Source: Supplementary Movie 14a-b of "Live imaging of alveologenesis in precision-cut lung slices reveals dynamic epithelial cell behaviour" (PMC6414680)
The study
The authors cut 300 µm slices from the lungs of young C57BL/6 mice, keep them alive in culture and film them for hours, to see how epithelial cells behave while alveoli, the gas-exchanging airspaces, develop after birth.

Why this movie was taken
It is part of a drug test of the actin-myosin cytoskeleton. Both slices are from postnatal day 3 mice. Left panel (A): control medium with DMSO. Right panel (B): 50 µM para-nitroblebbistatin, a photostable inhibitor of non-muscle myosin II. Slices were incubated with the drug for 2 h before filming began. Green is an EpCAM-FITC antibody, which labels the surface membrane of epithelial cells; magenta is SiR-DNA, which labels the nuclei of all cells. The letter "a" marks alveolar airspaces. Images are deconvolved widefield, a single z-plane, one every 15 min for 14 h; the clock is printed at top right of each panel. Scale bar 50 µm.

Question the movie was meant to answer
Does inhibiting non-muscle myosin II change how the epithelial cells behave over 14 h, compared with the control slice, and if so, how?

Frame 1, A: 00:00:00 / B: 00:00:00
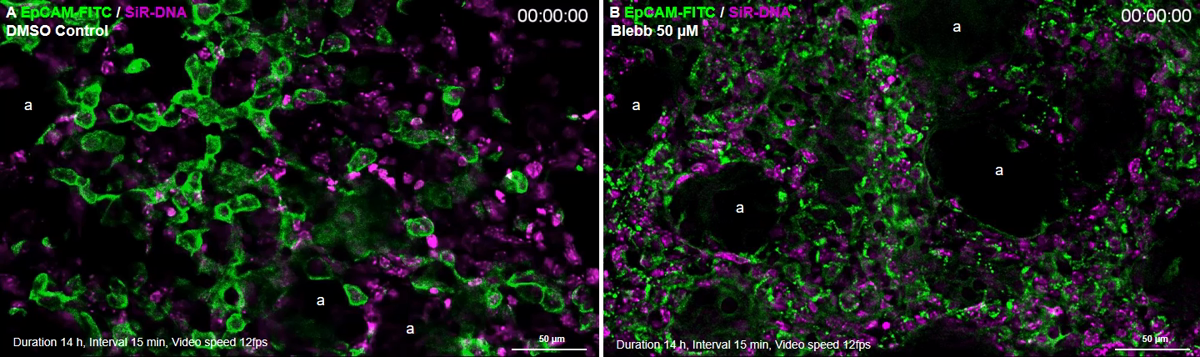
This is the gas-exchange region of a day 3 mouse lung, at the start of bulk alveologenesis, when septa begin to subdivide the simple saccular airspaces. EpCAM antibody marks the epithelium lining those spaces. SiR-DNA also shows nuclei without an EpCAM outline, probably mostly fibroblasts, endothelium and immune cells within the walls. In epithelia generally, non-muscle myosin II pulls on actin filaments to tension the cortex and junctions, retract the cell rear and drive rounding. The drug stops myosin from generating that force, so the test is whether epithelial shape change and movement depend on it.

In the control slice, epithelial cells have continuous EpCAM outlines around their nuclei. Many are plump and joined in chains or small clusters, probably type II cells or their precursors; others are drawn into thin strips beside airspaces, perhaps flattening toward type I. A few appear isolated, although neighbours may lie outside this single plane.

In the blebbistatin slice, airspaces remain open, but EpCAM is mostly in short segments and puncta within crowded walls, with few complete outlines. Two hours of myosin inhibition may already have disturbed the epithelium, but without a pre-drug frame, differences in region, depth or antibody labelling could also explain this. Motility cannot be judged yet.

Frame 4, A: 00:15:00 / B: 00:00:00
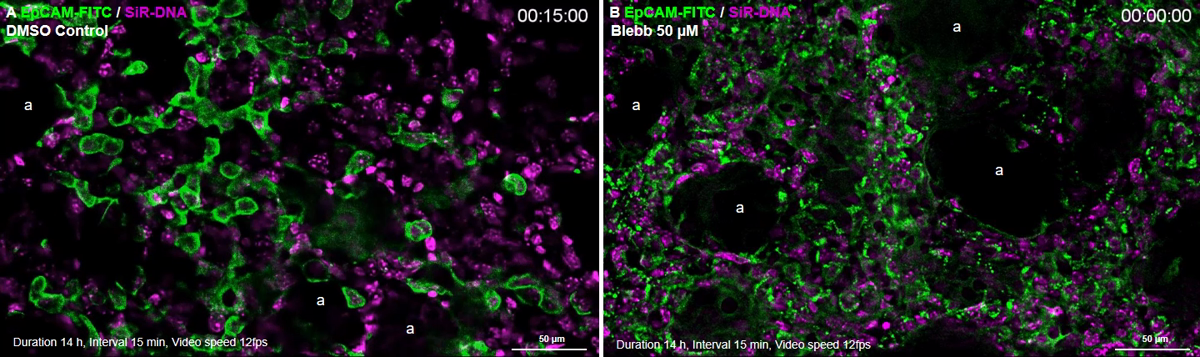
The control tissue settles as a block in these first 15 minutes, while the epithelium keeps its arrangement: the chains stay connected and the isolated cell near the central airspaces keeps its neighbours. The whole field moves together by about 2 µm and its EpCAM signal falls by roughly a seventh. Within one cluster, a closed EpCAM outline now surrounds a nucleus where there was only a diffuse patch. Of the joined pair just below it, the elongated cell is now rounder and its small round partner is broader and wedge-shaped, while they remain in contact.

Active cortical remodelling could do this within 15 minutes, but a change in tissue depth is more likely, because it accompanies a shift of the whole field. The plane would then cut through a cell body instead of grazing its surface, and faint EpCAM patches in the nearby dark gap would fade, as they do here. Nearby nuclei that came into view show sharp bright spots. Those spots are probably chromocentres, the clustered heterochromatin typical of mouse interphase nuclei, not mitosis.

The blebbistatin slice is still at time zero, so its unchanged appearance says nothing yet about reduced motility.

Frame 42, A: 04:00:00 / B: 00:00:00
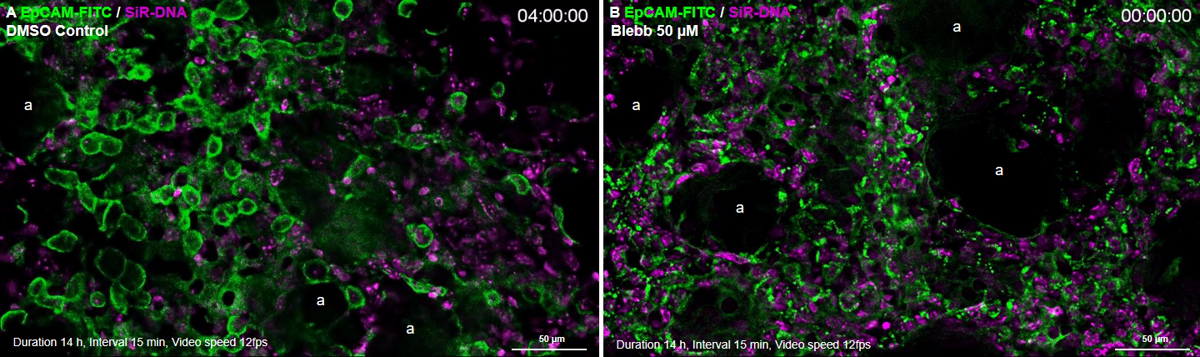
Control epithelial cells come into view in part of an unlabelled dark gap, probably an airspace, and many look rounder, yet the existing network hardly moves sideways: EpCAM-marked patches shift by a median of about 1.4 µm between 0:15 and 4:00. The joined pair and most of the chain keep their neighbours. Cells appear in the gap mainly from about 1:30 onward, first as faint arcs or caps and then as closed EpCAM rings. Several do so where faint EpCAM patches were present at time zero and faded at 0:15, so these cells were probably there already and came back into the plane as the tissue settled. Bulging from the wall below could add to this; crawling in from the side is not seen. The spreading EpCAM haze, like a membrane seen face-on, also fits a depth change.

Two of the new cells are much wider than their neighbours and show no clear nucleus, so swelling in culture is also possible. In the cluster, a tapered cell loses its upper extension and rounds up by about 2:00, perhaps by cortical contraction, although the moving plane could mimic this.

One thin strip I took for possible flattening now borders a newly visible cell, so it may be that cell's edge. The blebbistatin panel remains at time zero, so no comparison is possible yet.

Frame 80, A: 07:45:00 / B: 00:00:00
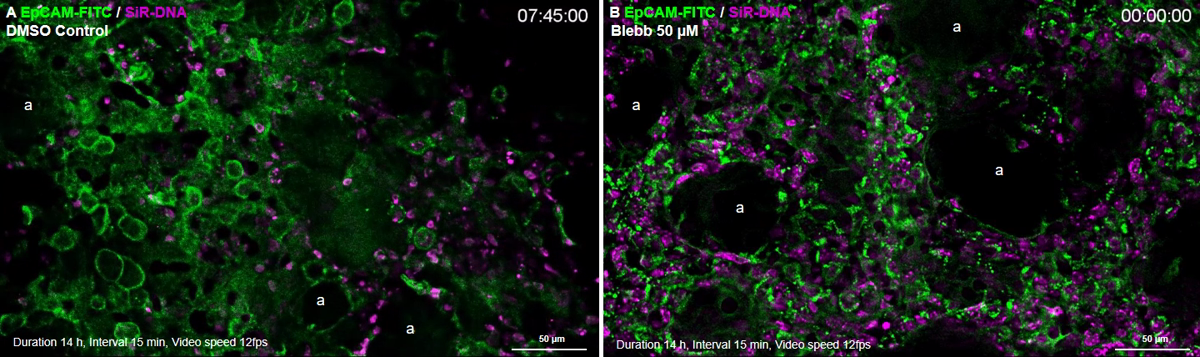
The control epithelium loses many sharp cell outlines and becomes a continuous, granular EpCAM layer, but its overall layout holds. The horizontal chain blurs into a broad band by about 5:30, and the granular signal then keeps spreading through the field until about 7:00 before it steadies. A joined pair of cells lower in the network fades in place, without crawling away; patches of the network shift by a median of only about 1 µm in this interval.

These cells may be spreading, so that one plane catches their membranes face-on, as would be expected during flattening toward type I cells. Tissue settling or tilt is at least as likely: nearby, a partial arc becomes a closed ring by about 5:30 while the pair fades, and compact nuclei come into view. Antibody uptake could add to the granular signal. Overall SiR-DNA signal falls by more than a third over the same hours, so many nuclei are leaving the plane, bleaching or losing dye. The two wide cells beside the dark gap stay pressed together, still without clear nuclei.

The blebbistatin slice remains at time zero, so the control's changes cannot yet be tested for myosin dependence.

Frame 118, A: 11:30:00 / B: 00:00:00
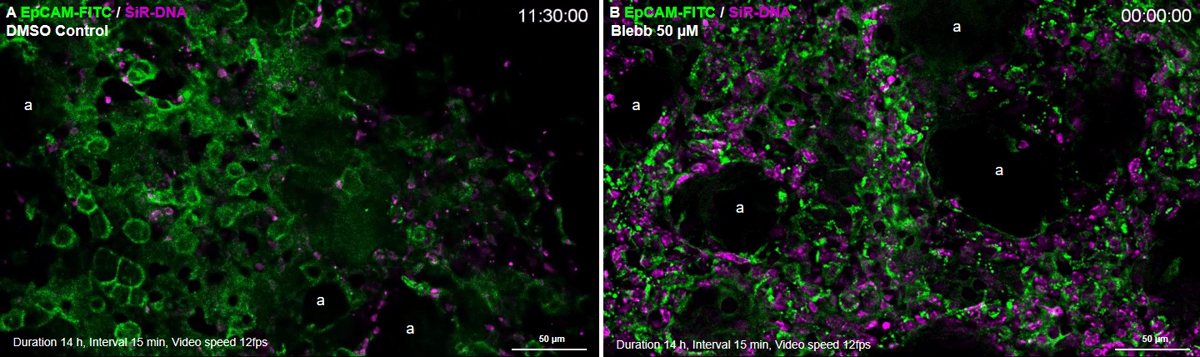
The control epithelium keeps changing cell outlines while its network shifts by a median of only about 1 µm. Around a small airspace within the network, a thin EpCAM-lined strip stays short until 9:00, then by 9:30 continues along the lower margin to the bright patch on the opposite side. By 11:30 part of it has opened into a small closed outline. A flat cell extending along the wall could do this, but the join coincides with an abrupt change across the whole field between 8:45 and 9:15, so the plane more probably reached an edge that was already there.

The cell above this airspace changes from a folded crescent to a rounded outline while staying anchored. Farther down, an open arc closes by about 9:30 as a neighbouring round cell later narrows and dims. These opposite changes again suggest uneven tissue movement in depth. The wide pair beside the dark gap now looks like a cluster of smaller compartments: one wide cell fades, the other looks narrower, and small neighbours come into view against them. Without visible mitotic chromatin this is not evidence of division.

The blebbistatin slice is still at time zero, so myosin dependence remains untested.

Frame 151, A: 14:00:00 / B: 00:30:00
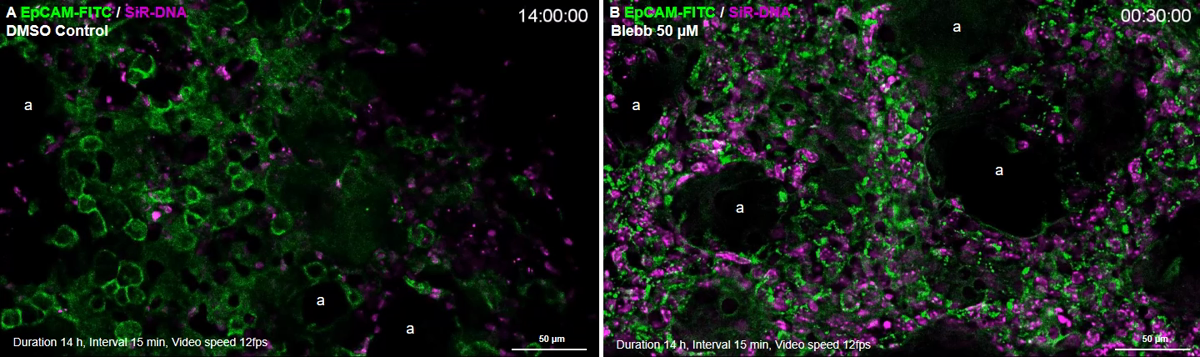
The control slice ends its 14 h with epithelial cells still changing outline in place; across the whole recording, patches of the network end a median of about 3 µm from where they began, and roughly a fifth move more than 5 µm. That is small but matches published control slices of this age, where cells migrated 2.5 µm on average in 13 h (PMC7658195). Beside the small airspace, the anchored cell opens from a partitioned outline into a larger curved one. The EpCAM strip along the lower margin breaks near that cell, where a nucleus sharpens from 12:00, while its far part stays and its bright end opens into a small ring by 14:00. Nearby dark gaps widen between 12:30 and 13:45. At 13:45 to 14:00 sharp cell outlines return in several parts of the granular layer, including an angular cell lower down. Such a quick, widespread return means the outlines had not been lost for good and points to movement through the plane. A compact, intense SiR-DNA body appears by 12:30 and persists; it could be condensed chromatin in a dying cell or a nucleus entering the plane.

The blebbistatin slice has now advanced 30 minutes. Its EpCAM and SiR-DNA signals brighten across the field by roughly a fifth to a quarter, probably from settling into focus or continued labelling, while airspace margins and most EpCAM segments hold their places. This fits reduced contractility, but does not yet show a drug effect.

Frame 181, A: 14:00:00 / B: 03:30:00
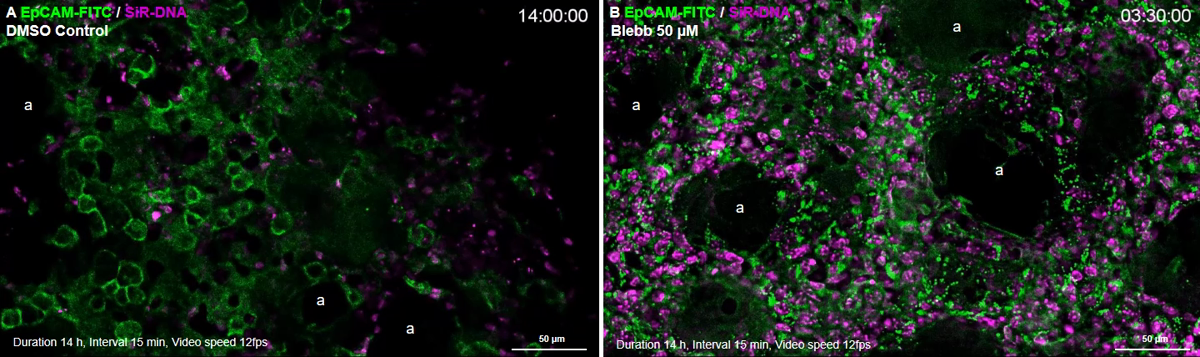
Under blebbistatin, epithelial cells barely move: EpCAM-marked patches shift by a median of about 0.8 µm over these three hours, close to the smallest movement that can be measured here. On the thin wall right of the large central airspace, beads of EpCAM line up along the margin by about 1:30 and persist. Just above, a cell's broken ring of EpCAM around its nucleus becomes a crescent on one side by about 2:15, then stays beside the same compact neighbouring nucleus until 3:30. The beads may be EpCAM clustered by the antibody or taken up into vesicles, since EpCAM is endocytosed and recycled in other cells (PMC8517208), or a thin, fragmented membrane entering the plane.

Nuclei brighten across the walls throughout the interval and look sharper after about 2:00, probably through continued SiR-DNA uptake or a change in depth. The open airspaces keep their general layout.

By a similar time, many closed, rounded outlines had come into view in the control and its network had shifted about 1.4 µm; neither is matched here. That fits a need for myosin II in movement and rounding, but depth movement supplied at least some of the control's new outlines, and the slices differed from the start.

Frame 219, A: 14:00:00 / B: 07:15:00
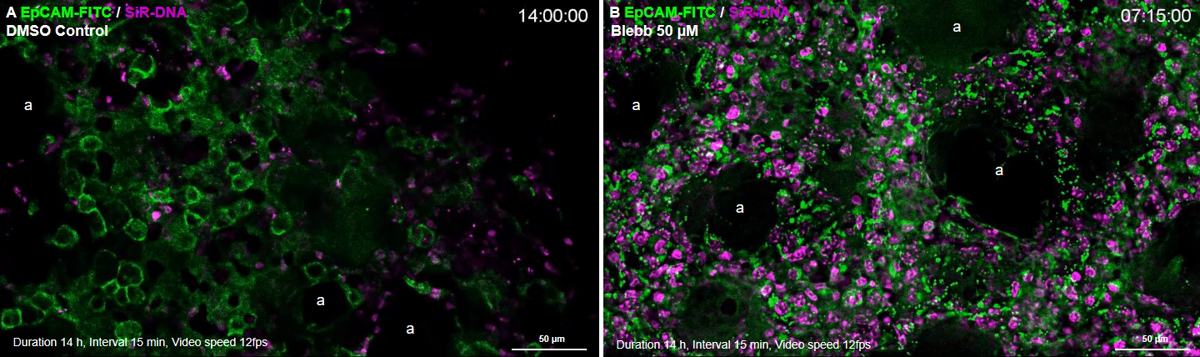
Under blebbistatin, epithelial cells stay almost fixed in place for another three and three-quarter hours, with a median shift of about 0.6 µm, no more than the measurement error. Around the smaller labelled airspace on the left, EpCAM clumps and beads keep their positions along the wall, and a thin EpCAM-lined spur at its lower margin neither retracts nor extends, remaining beside the same nucleus. No chain of cells advances, and no rounded outlines fill the airspace.

Nuclei change more than membranes. On the lower margin, an elongated SiR-DNA body shortens to a compact one between about 4:30 and 5:00 and then stays bright, while a speckled nucleus becomes clear at the right margin by 5:15 and persists. Slight movement in depth probably explains these changes; nuclear rounding or overlapping nuclei separating could also contribute.

Over the same hours, the control epithelium lost many sharp outlines to a granular EpCAM layer, a change not seen here. This difference is weak evidence for myosin action: in a companion movie from the study, a slice treated with the actin inhibitor cytochalasin D formed a similar layer, while its own control kept more outlines. Depth, region and the initially fragmented EpCAM could all account for it.

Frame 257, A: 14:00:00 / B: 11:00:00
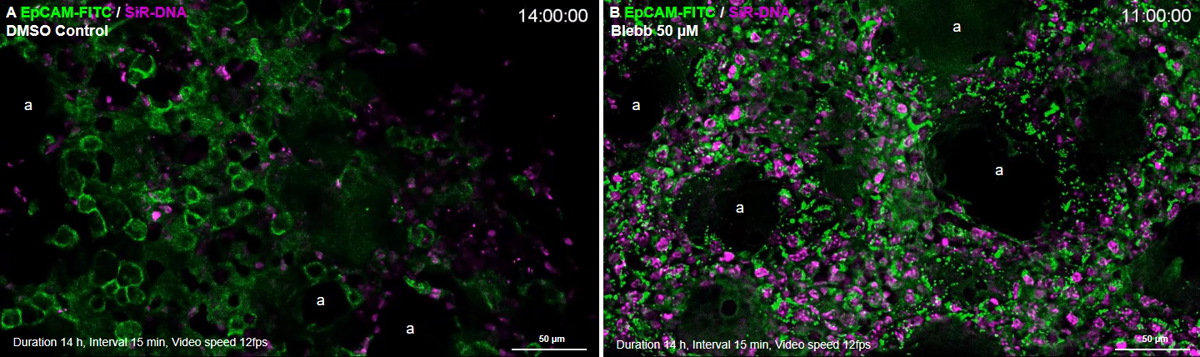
Under blebbistatin, epithelial cells still do not travel, and their membrane pattern changes little. EpCAM patches shift by a median of only about 0.6 µm. On the right margin of the smaller left airspace, one cell keeps its EpCAM cap over the same nucleus throughout, and the airspace neither fills nor collapses. The spur at the lower margin breaks up into a column of beads by about 9:15 but still stands beside the same nucleus at 11:00, so it has fragmented in this plane without clearly retracting. A low strip beside it along the wall becomes more distinct by 11:00. EpCAM across the field was already beaded, and relative to the overall signal the beads do not become clearly more common; a brief rise near 11:00 follows a change across the whole field at 10:45, so the plane probably shifted slightly.

SiR-DNA signal falls by about a seventh across the field, and many nuclei lose their broad, speckled profiles by 11:00, while the compact one on the lower margin stays intense. Bleaching and depth change are likely; chromatin condensation in stressed or dying cells is possible.

The sustained lack of movement fits reduced contractility, but declining tissue health could also immobilise cells, so immobility alone cannot be assigned to myosin II.

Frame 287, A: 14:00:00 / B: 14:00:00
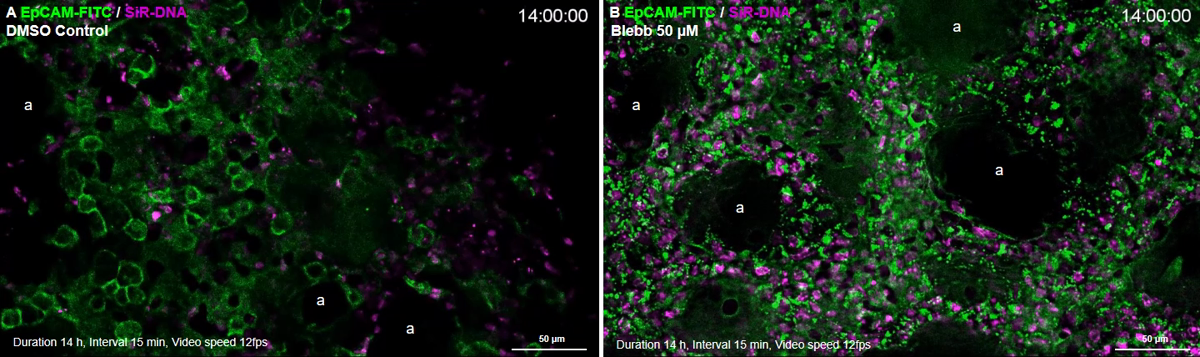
The blebbistatin-treated epithelium ends its 14 h still anchored. Its EpCAM patches finish a median of about 1.7 µm from where they began, against about 2.9 µm in the control, and only about 2% against 18% end more than 5 µm away. The cell on the right margin of the smaller left airspace keeps its EpCAM cap beside the same nucleus, and the airspace stays open. Change is local: on the lower margin, the low EpCAM strip persists as a slender process, while the beaded spur next to it becomes fainter but still stands. The process could be a thin protrusion or a membrane edge entering the plane.

EpCAM remains beaded, while many nuclei dim and lose detail, most clearly after 12:00. Bleaching, drift in depth and declining tissue health are all possible.

Overall, treated cells move less than control cells, as expected if myosin II supplies the force for epithelial movement. The control's movement is itself only a few micrometres, too small to see as crawling, and includes change of cell outline and of depth. The slices also differed from time zero, so this pair supports reduced motility and remodelling rather than proving that myosin II inhibition caused them.

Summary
Day 3 lung epithelium lines airspaces that are being subdivided. In epithelia generally, non-muscle myosin II tensions actin at the cortex and junctions, driving rounding and retraction. Control cells began as EpCAM-outlined chains and clusters. From about 1:30 closed, rounded outlines came into view in a dark gap, several where faint EpCAM had been present at time zero. Between about 4:30 and 7:00 many sharp outlines gave way to a granular EpCAM layer, and some returned at 13:45–14:00. Bulging, spreading or swelling could contribute, but tissue settling through the single plane explains much of this. Beneath these changes, the control network moved slowly: EpCAM patches ended a median of about 3 µm from their start.

The blebbistatin slice began with mostly fragmented EpCAM and few complete outlines. Its cells stayed anchored and its labelled airspaces stayed open, with a median net movement of about 1.7 µm. EpCAM beads lined one wall by about 1:30. A spur became a column of beads by about 9:15 and still stood at 14:00. Nuclei brightened until about 5:00, then dimmed to near their starting level.

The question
Yes for the difference, less surely for its cause. With drift of the whole field removed, about 18% of EpCAM patches in the control ended more than 5 µm away in 14 h, against about 2% under blebbistatin. Nuclei moved less too, by a median of about 2.0 against 3.1 µm. The control value resembles published P3 slices, 2.5 µm on average in 13 h (PMC7658195). A second control in a companion movie moved about 3.6 µm, and a slice with actin polymerisation inhibited by cytochalasin D about 2.1 µm. So movement is low wherever actin or myosin is blocked, as expected if actomyosin drives it. The movement is reduced, not shown to be abolished, and it includes change of cell outline as well as travel.

Treated cells also rounded and reshaped less visibly, but this is weaker evidence. Depth movement supplied some control outlines, and the cytochalasin slice formed a granular layer like the control's. The slices already differed at time zero, after 2 h in drug, and only one of each is shown. Region, labelling and tissue health remain alternatives. Pre-drug imaging, z-stacks, tracking of whole cells and washout would be needed.

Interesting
First, EpCAM was fragmented and beaded in the blebbistatin slice from the start, and its beads did not become more common relative to the overall signal over 14 h. If the drug did this, it acted within the 2 h before filming. Lost cortical tension might alter membrane turnover, since EpCAM is endocytosed and recycled in other cells (PMC8517208), but antibody clustering, region or cell damage is equally possible. Confidence in the beading is high, in its cause low. Filming from before drug addition with a genetic membrane reporter, an endocytic marker and a viability dye would separate these.

Second, several rounded control cells, including a wide pair, lacked clear nuclei at 4:00. They may be swollen, cut above the nucleus, or poor at retaining SiR-DNA; related Hoechst dyes are pumped out by ABCG2 in other cells (PMC5381900). Confidence is low to moderate. Z-stacks with a histone-reporter mouse and an efflux inhibitor would test this.

Third, nuclear signal in the control fell by about half within 8–9 h and then levelled off, while in the treated slice it rose by about half over 4–5 h before falling back. This could reflect changing nuclear tension or chromatin condensation, but dye uptake, bleaching and depth are likelier. SiR-DNA itself can cause DNA damage responses (PMC5962532), so stress is possible in both slices. Confidence in a biological cause is low. Volumetric imaging of a nuclear reporter with a caspase sensor would help.

